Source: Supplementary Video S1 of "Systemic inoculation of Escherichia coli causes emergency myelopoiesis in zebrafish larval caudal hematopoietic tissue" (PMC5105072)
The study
The authors inject non-pathogenic Escherichia coli into the bloodstream of 2-day-old zebrafish larvae, at a site close to the ear, and study how blood cells in the caudal hematopoietic tissue (CHT, a transient blood-forming organ in the tail) respond.

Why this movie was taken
It is part of the basic description of the infection model. The larva is Tg(mpeg1:eGFP), in which macrophages are green; the bacteria carry DsRed and are red (dose in the matching figure 5-10 × 10³ cfu). Single panel: fluorescence over a grey transmitted-light view of the CHT region, live, anaesthetised, in agarose, confocal, 20x objective. One image about every 5 min; the matching figure covers about 0.5 to 6 h after injection. The printed clock runs from 00:00 to 05:39, read as hours:minutes since filming began. Scale bar probably 20 µm, as in the matching figure. White stars and any arrowheads were added by the authors to mark cells of interest.

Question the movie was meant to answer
How do macrophages in this region behave in the hours after bacteria enter the blood, and what happens to the red signal and to the green cells over time?

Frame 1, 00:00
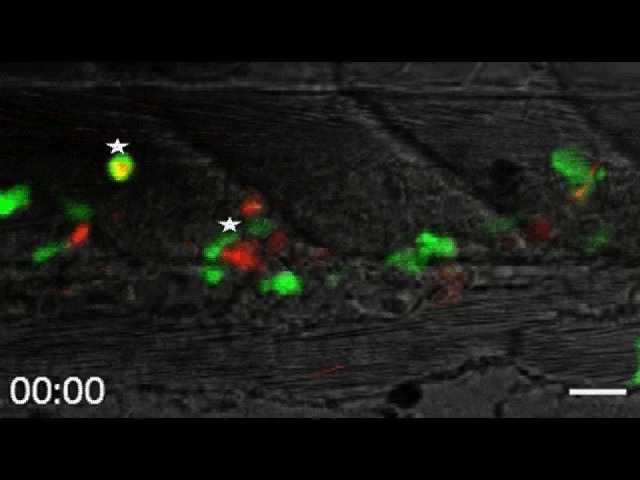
The caudal hematopoietic tissue is a vein plexus beneath the tail muscle. In 2-day larvae, stem and progenitor cells lodge there among endothelial and stromal cells, alongside macrophages and neutrophils. Blood percolates slowly through it, so resident macrophages, many of them in or against the vessels, can sample passing particles and engulf them into phagosomes, which acidify and digest the contents. The experiment asks how these cells cope with a sudden bloodstream load of E. coli, and what that costs them.

By this frame, probably about half an hour after injection, capture is already under way. eGFP-positive macrophages are scattered through the tissue, some irregular or elongated. The isolated starred cell is rounded and its eGFP overlaps strongly with DsRed, which fits bacteria already inside it, though a single view cannot exclude bacteria lying above or below. At the second star, several macrophages border a large DsRed mass, and a macrophage farther along the tail overlaps a DsRed streak.

Much DsRed has no matching eGFP, including dim, cell-sized patches. These bacteria may be clumped, stuck to vessel walls, or inside unlabelled cells. In other zebrafish work, scavenger endothelium of the caudal vein takes up blood-borne nanoparticles (PMC9665412); E. coli are cleared from blood mainly by macrophages, to which they readily stick (PMC3764221), while neutrophils engulf E. coli efficiently in solid tissue such as muscle (PMC4073276). Whether the bacteria are alive cannot be told, since DsRed is stable and can outlast them.

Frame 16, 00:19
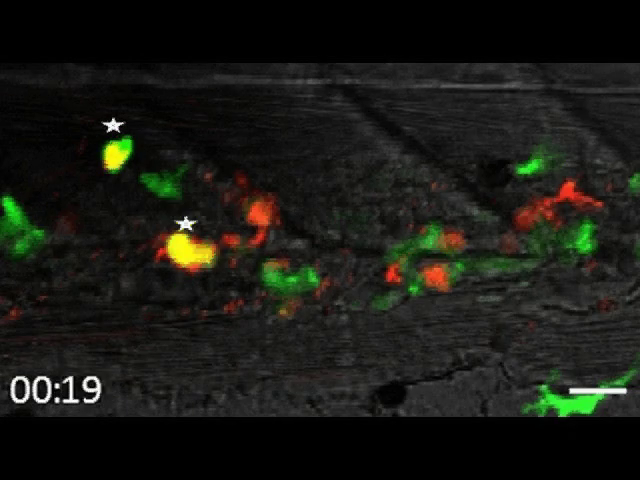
The macrophages at the second star engulf the bacterial mass they had been bordering. Their eGFP starts to overlap DsRed within about 5 minutes, two rounded double-positive bodies are present by 00:09, and by 00:19 they form one compact, curved body. This is probably actin-driven phagocytosis of a clump, perhaps by two macrophages now pressed together; fusion cannot be inferred. The isolated starred macrophage barely moves, while DsRed overlap fills most of it and leaves an eGFP-rich edge. It may be taking up more bacteria or consolidating phagosomes, though focus could contribute.

Uptake is uneven. Neighbouring macrophages with little DsRed elongate and change position, and a branched one spreads in the ventral tissue, so the loaded cells are the rounder, less mobile ones.

DsRed outside macrophages also becomes more extensive, as spots, curved strands and a branched shape farther along the tail. That shape suggests bacteria in or on eGFP-negative cells, perhaps endothelium or neutrophils. Continued trapping from blood is likelier than growth alone in 19 minutes.

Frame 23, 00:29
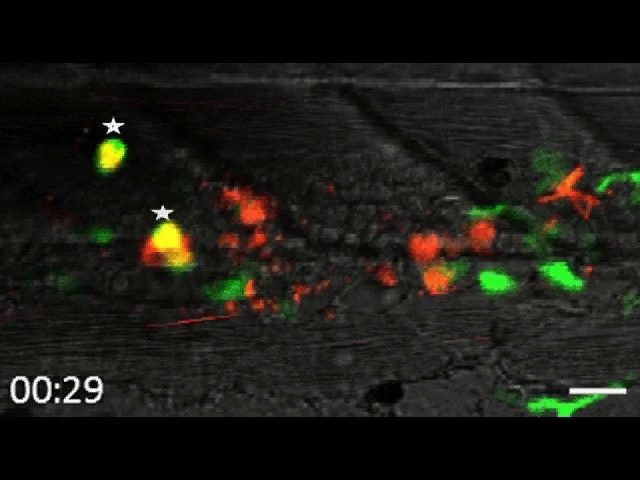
The starred macrophages settle around their bacterial load while their less-loaded neighbours keep patrolling. The compact body at the second star opens by 00:24 into a large and a smaller double-positive lobe, and DsRed now lies between and beside them. This makes fusion less likely and fits two macrophages sharing a clump, though one cell with large, eGFP-excluding phagosomes is possible. The isolated macrophage loses its side bulge, leaving a rounded cell with a thin eGFP rim, probably cytoplasm pressed around packed phagosomes.

Farther along the tail, eGFP that overlay the DsRed masses largely moves off or leaves focus, yet the rounded, cell-sized masses remain. This strengthens the idea that eGFP-negative cells hold much of the load. The branched DsRed shape sharpens into crossed arms; a motile cell such as a neutrophil could do this, but bacterial strands are not excluded.

A straight DsRed streak along the ventral CHT, present only at 00:29, is probably a bacterium or bacteria-carrying cell swept along in blood during the scan, so some bacteria may still be circulating.

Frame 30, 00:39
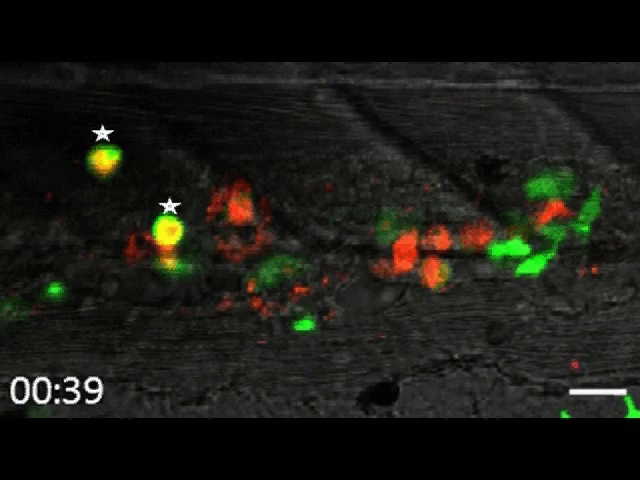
The loaded macrophages round up while largely staying put, and DsRed that lacks eGFP keeps changing shape. At the second star, the larger lobe separates into a sphere with an eGFP-rich rim around DsRed, above a smaller double-positive portion, consistent with tightly packed phagosomes. The isolated macrophage also rounds, with eGFP concentrated at one edge. Whether they are digesting the bacteria or becoming overloaded cannot yet be told.

The branched DsRed shape curls into a strand-lined, hollow form by 00:34 and a compact wedge by 00:39. A motile, bacteria-laden cell such as a neutrophil could do this, but so could folding strands of clumped bacteria; nothing here labels neutrophils. Just tailward of the second star, a DsRed body sits inside a loose DsRed shell about 17 µm across with little eGFP, perhaps bacteria along the edge of a larger unlabelled cell or vessel pocket. Beside the second star, DsRed draws out into a point, then lies apart as a dim patch, perhaps another carrier leaving the shared clump.

Lightly loaded macrophages keep changing shape and gather near the wedge, though attraction to it is unproven. Nearby rounded DsRed masses rearrange but persist; one keeps a partial eGFP edge, so macrophages probably hold some of this load too.

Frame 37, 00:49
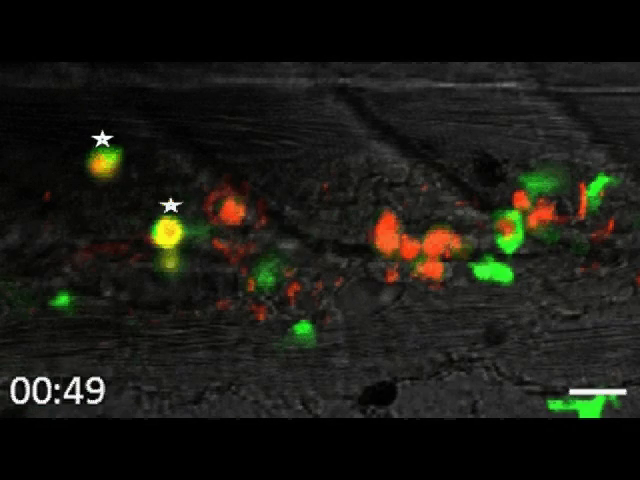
Macrophages farther along the tail, until now lightly loaded, appear to be capturing bacteria. Two elongated ones beneath a faint DsRed patch become more compact by 00:44; by 00:49 an eGFP-rich macrophage curves around a DsRed body, leaving a partial rim. This fits a phagocytic cup or a large, newly filled phagosome, made as actin pushes membrane around the target. The target could be a bacterial clump or a bacteria-laden cell, and which macrophage took it is uncertain.

The nearby DsRed wedge divides into separate bodies by 00:44, so several carriers or a breaking clump now fit better than one motile cell. Another DsRed strip then lies against an elongated macrophage.

The starred macrophages remain nearly stationary and loaded. Below the second star, the smaller portion loses much of its DsRed while the sphere stays bright; digestion, transfer or a focus shift could explain this.

Thin ventral DsRed streaks at 00:44 probably mark objects moving in flow, so circulation likely still delivers bacteria.

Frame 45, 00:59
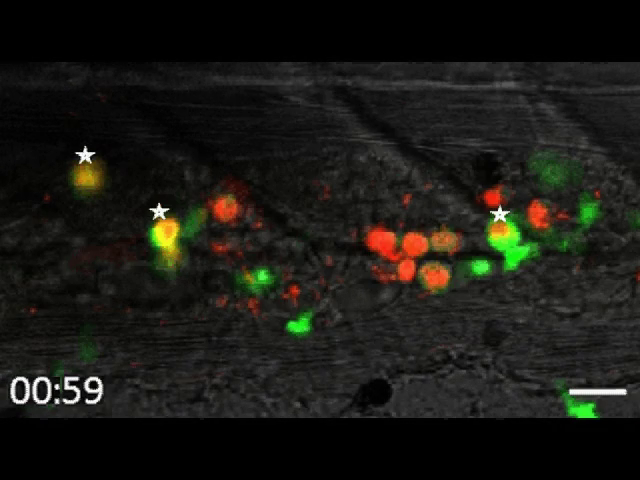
The newly loaded macrophage farther along the tail, now starred, completes its capture. By 00:54 it is a sphere with eGFP all around an off-centre DsRed body, favouring a closed phagosome over an open cup. By 00:59 the two signals overlap more, perhaps as the cargo breaks up or the cell turns. The macrophage beneath it, with little DsRed, changes from a block to a stretched form touching it, while a small eGFP body lies apart; whether this is a fragment or another cell is unclear.

The neighbouring DsRed cluster separates into rounded, cell-sized bodies, two with weak eGFP. This fits individual bacteria-filled cells, some probably macrophages with little visible cytoplasm, rather than one bacterial clump.

The isolated starred macrophage creeps several micrometres and loses its bright eGFP edge; defocus or early eGFP loss could explain this. At the second star, DsRed returns to the lower portion, so my digestion reading there now looks unlikely.

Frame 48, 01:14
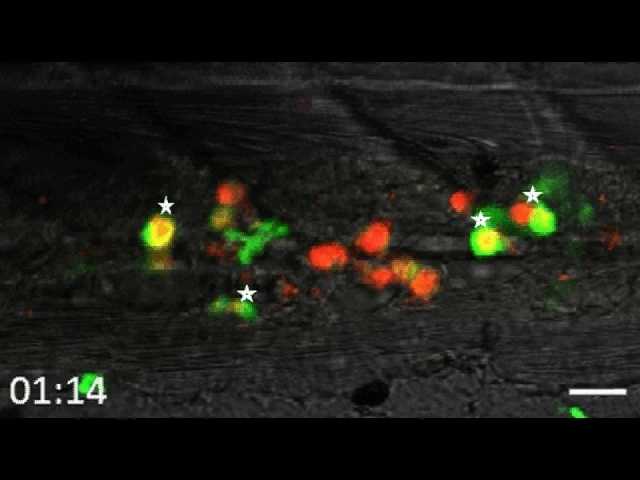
More CHT macrophages now carry bacteria, and they round up as they fill. This step covers 15 minutes, so the events between are unseen. Farther along the tail, where one loaded macrophage touched a lightly loaded neighbour, two starred macrophages are now rounded. The headward one holds a central DsRed core inside eGFP. The tailward one shows weaker, diffuse overlap, so it has probably fed too, while a bright DsRed body still rests against its side; identities cannot be traced. A third, ventral starred macrophage overlaps smaller DsRed spots. Scattered DsRed specks near it have thinned, consistent with scavenging, while a macrophage with little DsRed spreads branched protrusions nearby, probably probing for targets.

The rounded DsRed bodies disperse, some becoming oval. If matched correctly, one moved nearly 20 µm, a plausible leukocyte crawling speed, which supports cells rather than loose clumps.

The isolated starred macrophage is gone, taking both signals. Digestion or eGFP loss alone would probably leave stable DsRed behind, so departure from the plane, or lysis with dispersal, is likelier. The second-star macrophage remains loaded, so a heavy load has not yet visibly destroyed it.

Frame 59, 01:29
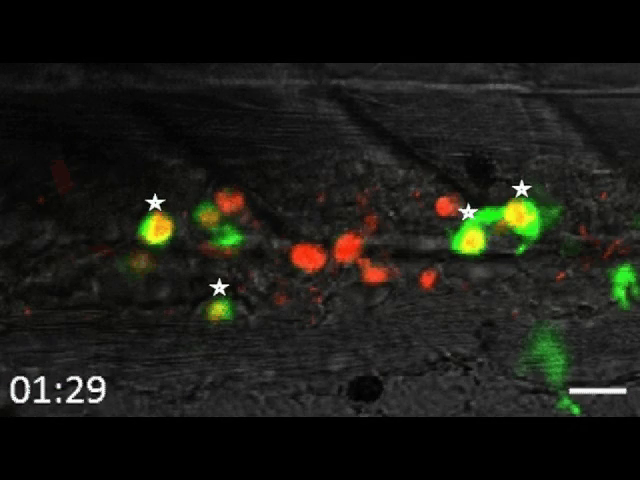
Macrophages farther along the tail are still feeding. The DsRed body resting against the tailward starred macrophage at 01:14 is taken over: an eGFP-rich extension or third macrophage brightens between the pair by 01:19, reaches the body by 01:24, and eGFP surrounds DsRed by 01:29, consistent with engulfment of a bacterial clump or bacteria-laden cell. Which macrophage took it is unclear, and the eGFP bridge shows contact or overlap, not fusion. The partner keeps a central DsRed core within eGFP, probably a packed phagosome.

The branched macrophage withdraws its arms beside DsRed, and the ventral starred one rounds up, but the second-star cell changes little. Among the central carriers, a large body with weak eGFP gives way to a small DsRed remnant between 01:24 and 01:29; departure from focus or break-up could explain this. Macrophages with little DsRed move into view ventrally and farther along the tail, possibly recruited, though ordinary patrolling fits too.

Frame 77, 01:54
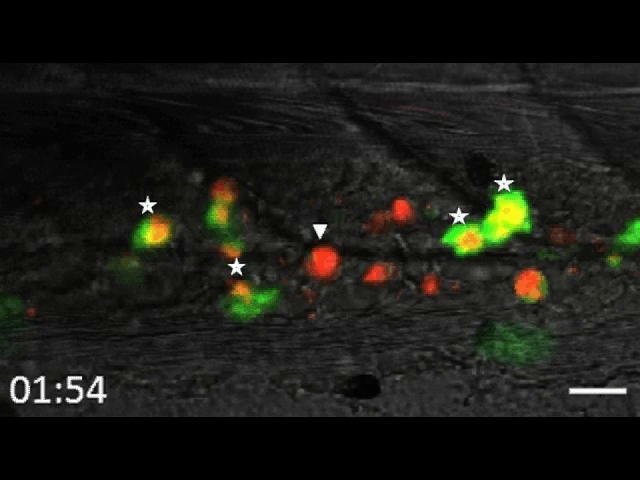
The eGFP-negative carriers are still moving: the two large central DsRed bodies draw together until they almost touch at 01:49, and only one rounded body, now marked by an arrowhead, remains at 01:54. It is about the size of either one, so overlap, engulfment with compaction or departure of one are all possible; division of bacteria is not shown.

The paired macrophages shorten the bridge between them. The DsRed lying at the edge of the upper partner at 01:34 later overlaps its eGFP broadly, probably as cargo is drawn inside and broken up, while the lower partner keeps its core. The ventral starred macrophage stretches, creeps dorsally and compacts by 01:49; at 01:54 a spread eGFP-rich cell lies beneath its DsRed, perhaps a second macrophage making contact.

A rounded, DsRed-filled cell with a thin eGFP edge appears suddenly below the pair, probably an already loaded macrophage arriving from flow or another plane. DsRed streaks, including one curving through the plexus at 01:44, suggest that bacteria or carriers still circulate.

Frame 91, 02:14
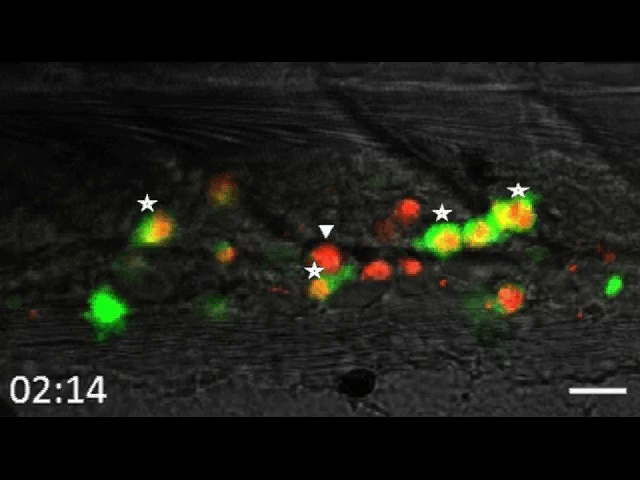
A loaded macrophage is still foraging: the ventral starred cell travels about 18 µm by 01:59, rounds around its DsRed by 02:04, then reaches the arrowheaded eGFP-negative body, with eGFP along its edge at 02:14. That speed fits active crawling, so carrying some bacteria does not by itself immobilise a macrophage. The contact may begin uptake of the carrier or clump, but no engulfment is visible. A DsRed-poor eGFP body stays behind and dims, supporting two cells at 01:54, though a shed fragment is possible.

The paired macrophages separate, with the bridging lobe staying with the lower partner, then form a chain of three bodies, each with a DsRed core. This favours a third loaded macrophage over a simple extension, and argues against fusion.

The recently arrived loaded cell becomes lumpy, with DsRed spots at its edge beside diffuse eGFP; early break-up or contact with another macrophage could explain this. Farther along the tail, a branched macrophage gives way to a small eGFP body, perhaps a rounded part or fragment. A bright macrophage without visible DsRed appears ventrally, while the second-star cell barely changes.

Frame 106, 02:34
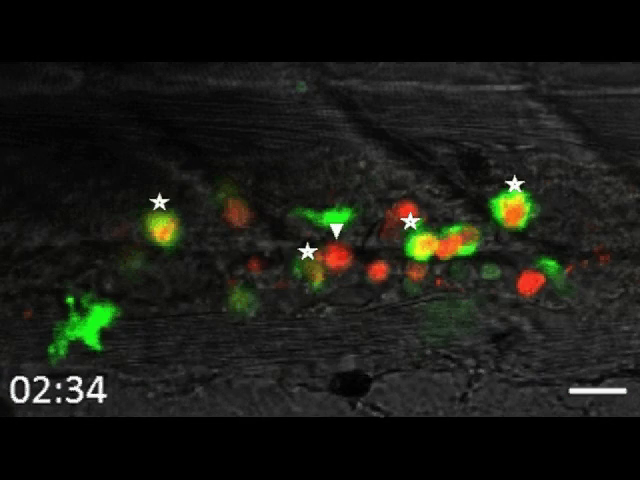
The macrophages now divide clearly into roaming and loaded states. The ventral macrophage without visible DsRed rebuilds its shape at every time point, spreading branches by 02:24, compacting deeper ventrally at 02:29 and branching again by 02:34, consistent with rapid actin-driven searching. The second-star macrophage pushes out an eGFP-rich lobe by 02:24 but is round again by 02:29, so it stays active without really travelling.

The chain breaks: the upper partner pulls away between 02:29 and 02:34 as a sphere with eGFP around DsRed, while the other two stay in contact. This strengthens the case for separate loaded macrophages.

The ventral starred macrophage stays against the arrowheaded body for about 20 minutes, yet the body remains outside it and the macrophage's eGFP dims, through defocus or early damage. The lumpy loaded cell is gone at 02:19; a DsRed body beside an eGFP crescent nearby at 02:34 may be that cell returning or a new arrival. An elongated, DsRed-poor macrophage also appears above the arrowheaded body.

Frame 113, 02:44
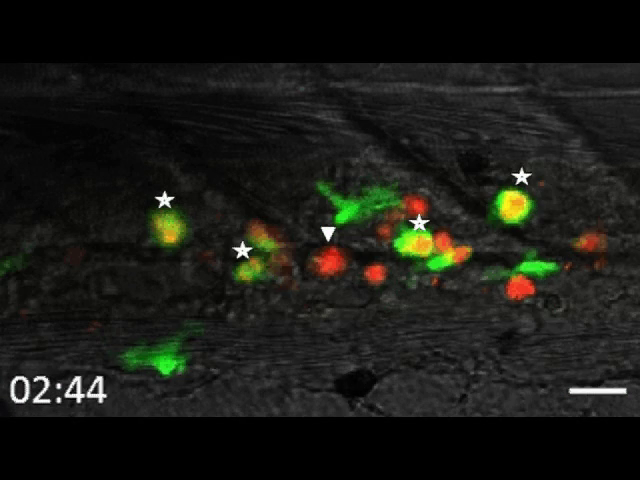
The starred macrophage's contact with the arrowheaded eGFP-negative body ends without visible uptake: the body keeps its DsRed and gains no eGFP rim. The star moves headward to a lumpy double-positive cell, implying roughly 16 µm of crawling in five minutes. However, another eGFP-positive cell was already near that spot, so identity is uncertain.

The DsRed-poor macrophages stay in search mode. The ventral one stretches around an empty loop by 02:39, then flattens about 25 µm farther along the tail by 02:44. The one above the arrowheaded body shortens, then spreads arms toward a DsRed body, perhaps probing it.

The chained cells rearrange: eGFP slides beneath the trailing DsRed bodies, leaving one largely unwrapped, so not all that cargo was securely inside. The separated partner stays spherical and its signals overlap more, consistent with phagosome remodelling or rotation.

Near the tailward DsRed body, the eGFP crescent becomes a distinct elongated macrophage, weakening my suggestion that the pair was one returning loaded cell. Beyond it, another DsRed carrier appears.

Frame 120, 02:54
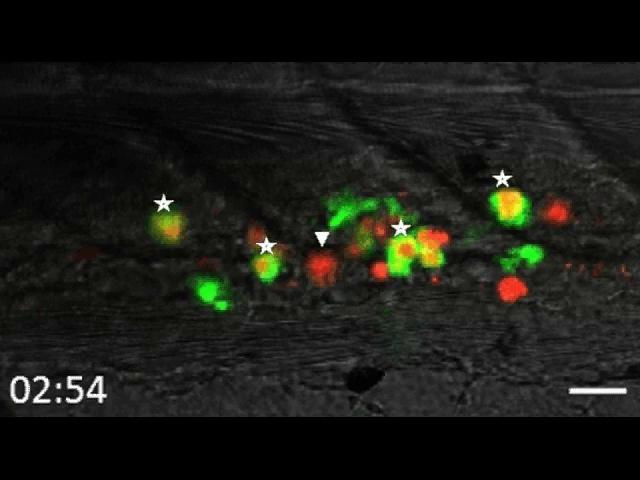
In the tailward cluster, one piece of cargo is covered while another stays exposed. By 02:49 eGFP covers most of the DsRed body at the trailing end, making a rounded cell with a clear core. The bare body beside it, unwrapped at 02:39, is not taken in: through 02:54 it sits as an uncovered cap on this cell, so it may be attached to the surface, held in a cup open toward the viewer, or a separate carrier. The starred cell curves its eGFP around a DsRed core and by 02:54 extends a lobe against a small DsRed body, perhaps starting to capture it.

The headward double-positive cell changes from lumpy to a sphere with an eGFP-rich crescent, which argues against it breaking up. The ventral DsRed-poor macrophage stretches dorsally at 02:49, then apparently enters the plexus as a compact cell by 02:54, about 25 µm away and plausible for rapid crawling.

The branched macrophage compacts beside its DsRed target, which dims, then arches over several faint DsRed spots; uptake, break-up and defocus all remain possible. A DsRed carrier arrives beside the separated partner without visible engulfment. The arrowheaded body still lacks an eGFP rim.

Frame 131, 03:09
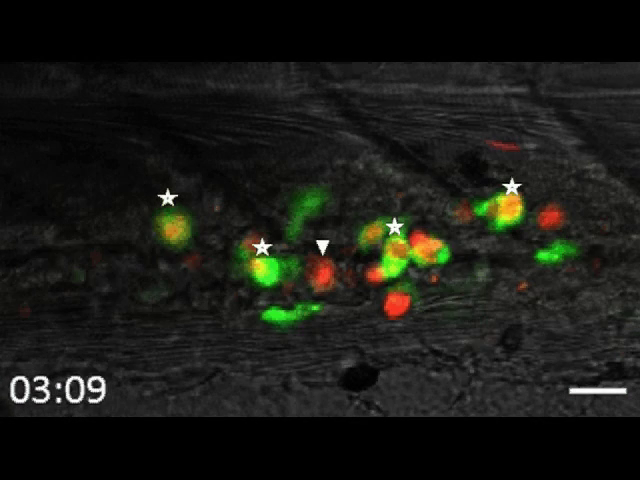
Bacteria-laden, eGFP-negative carriers keep moving among the macrophages, and contact often does not become stable uptake. In the central cluster, eGFP briefly overlaps the small DsRed body by 02:59, but it lies largely outside again at 03:04, so the capture I thought was beginning is not established. Its neighbour covers most of its DsRed cap, then leaves part uncovered at 03:09.

The bright tailward DsRed body shifts slowly until 03:04. A similar body then lies about 33 µm headward, beneath the cluster; if it is the same one, a fast carrier such as a neutrophil, or transport by flow, could explain this. A dimmer DsRed object moves tailward, and the separated starred macrophage extends a lobe beside it, perhaps probing it.

The arched eGFP shape resolves into a DsRed-poor macrophage that leaves headward and a double-positive body that stays, so it was probably two cells. The ventral searcher apparently passes beneath the headward starred macrophage, whose eGFP area enlarges; contact or overlap could contribute. The arrowheaded body still lacks a rim.

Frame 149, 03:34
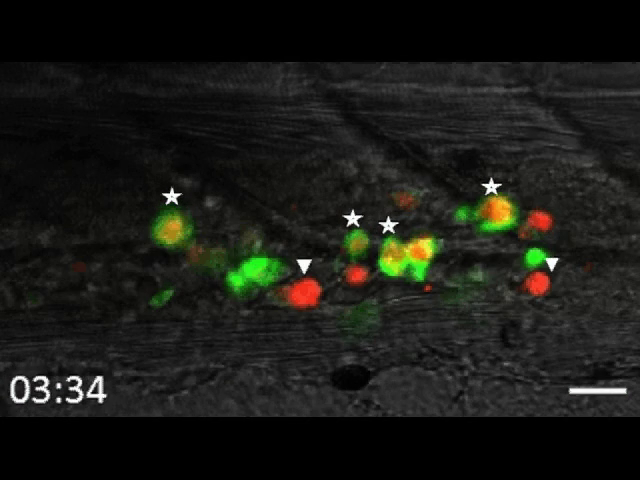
Captured bacteria become more enclosed in the central pair of macrophages, while eGFP-negative carriers elsewhere remain uneaten despite contact. The DsRed cap I had called partly uncovered is alternately exposed and overlapped, then sits as a core within eGFP by 03:34, probably a consolidated phagosome. Below it, the ventral searcher reaches the small DsRed body at 03:24, then moves off without covering it. Touch alone is evidently not enough; the target may be shielded inside another cell.

The headward starred eGFP shape resolves into a DsRed-poor macrophage and a stretched double-positive cell that dims, so I was probably describing overlapping cells when I called it one loaded forager.

The arrowheaded body becomes diffuse by 03:14, then is replaced at 03:34 by a compact, bright one beside that DsRed-poor macrophage: a motile carrier rounding up, refocusing or a new arrival. Another carrier appears tailward by 03:24; the macrophage beside it rounds without engulfing it.

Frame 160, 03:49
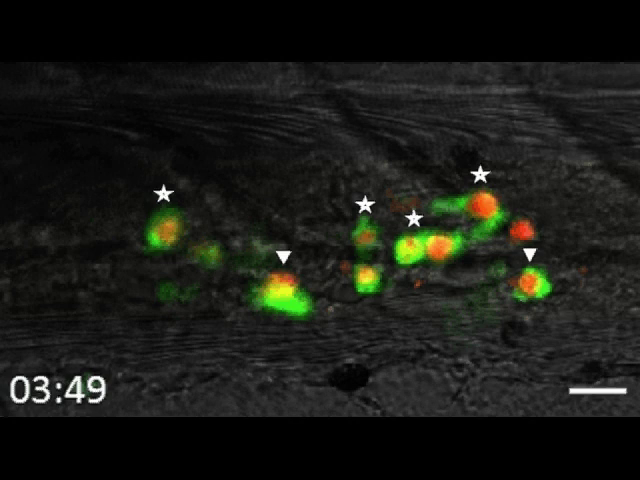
Macrophages now move onto rounded, DsRed-filled bodies that lacked eGFP at three sites, in what could be uptake but is so far only close overlap. Headward, the DsRed-poor macrophage crawls roughly 12 µm to the arrowheaded body by 03:39 and sends an eGFP-rich arm over it. The cover is unsteady: by 03:44 eGFP cups the side and underside with part of the DsRed exposed, and by 03:49 the signals overlap broadly again while DsRed still protrudes. Tailward, a compact eGFP body flattens against the second arrowheaded target by 03:44, then largely surrounds it by 03:49. This fits actin-driven phagocytic cups, which can form within minutes, but closure is not shown. If the targets are infected cells, perhaps dying neutrophils, this would be efferocytosis; free bacterial clumps remain possible.

In the centre, the small DsRed body is bare until 03:44. At 03:49 a double-positive body lies about 4 µm away and faint DsRed remains beside it, so either a macrophage has covered the small body or another loaded cell has come into focus next to it.

The tailward starred macrophage stretches around its DsRed core, so a loaded cell can still remodel, while the DsRed body beside it remains uncovered.

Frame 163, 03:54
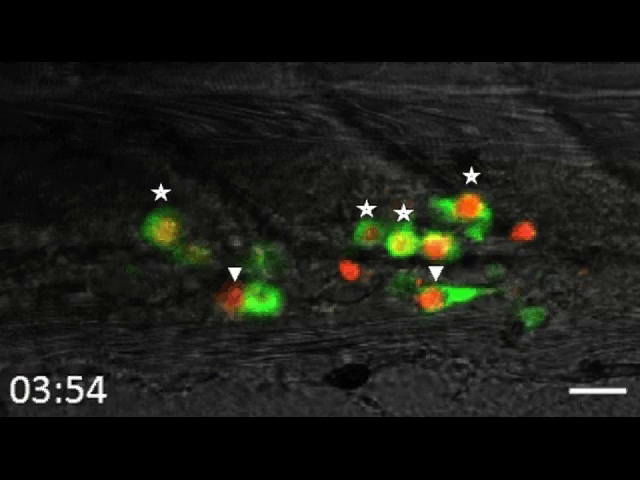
Two of the three overlaps at 03:49 come apart, so they were probably contacts or partial cups, not closed phagosomes. The headward DsRed body now lies beside its macrophage with only their edges overlapping. Both have moved roughly 15-20 µm headward, DsRed in front and eGFP behind, which fits a macrophage pursuing or clinging to a motile carrier such as a neutrophil.

If the tailward arrowhead marks the same pair, it travelled about 35 µm headward in five minutes; its DsRed body keeps the same size and brightness, which supports one object. Its DsRed leads with a thin eGFP edge, while the macrophage stretches into a tapered tail: either a polarised macrophage carrying cargo at its front or one dragged by a carrier. A swap of cells during the gap remains possible.

In the centre, the small double-positive body gives way to a bright bare DsRed body nearby, perhaps cargo lost, or the faint neighbour coming into focus as the macrophage left. The starred loaded macrophages, by contrast, stay nearly in place; the elongated central one rounds with eGFP encircling its DsRed.

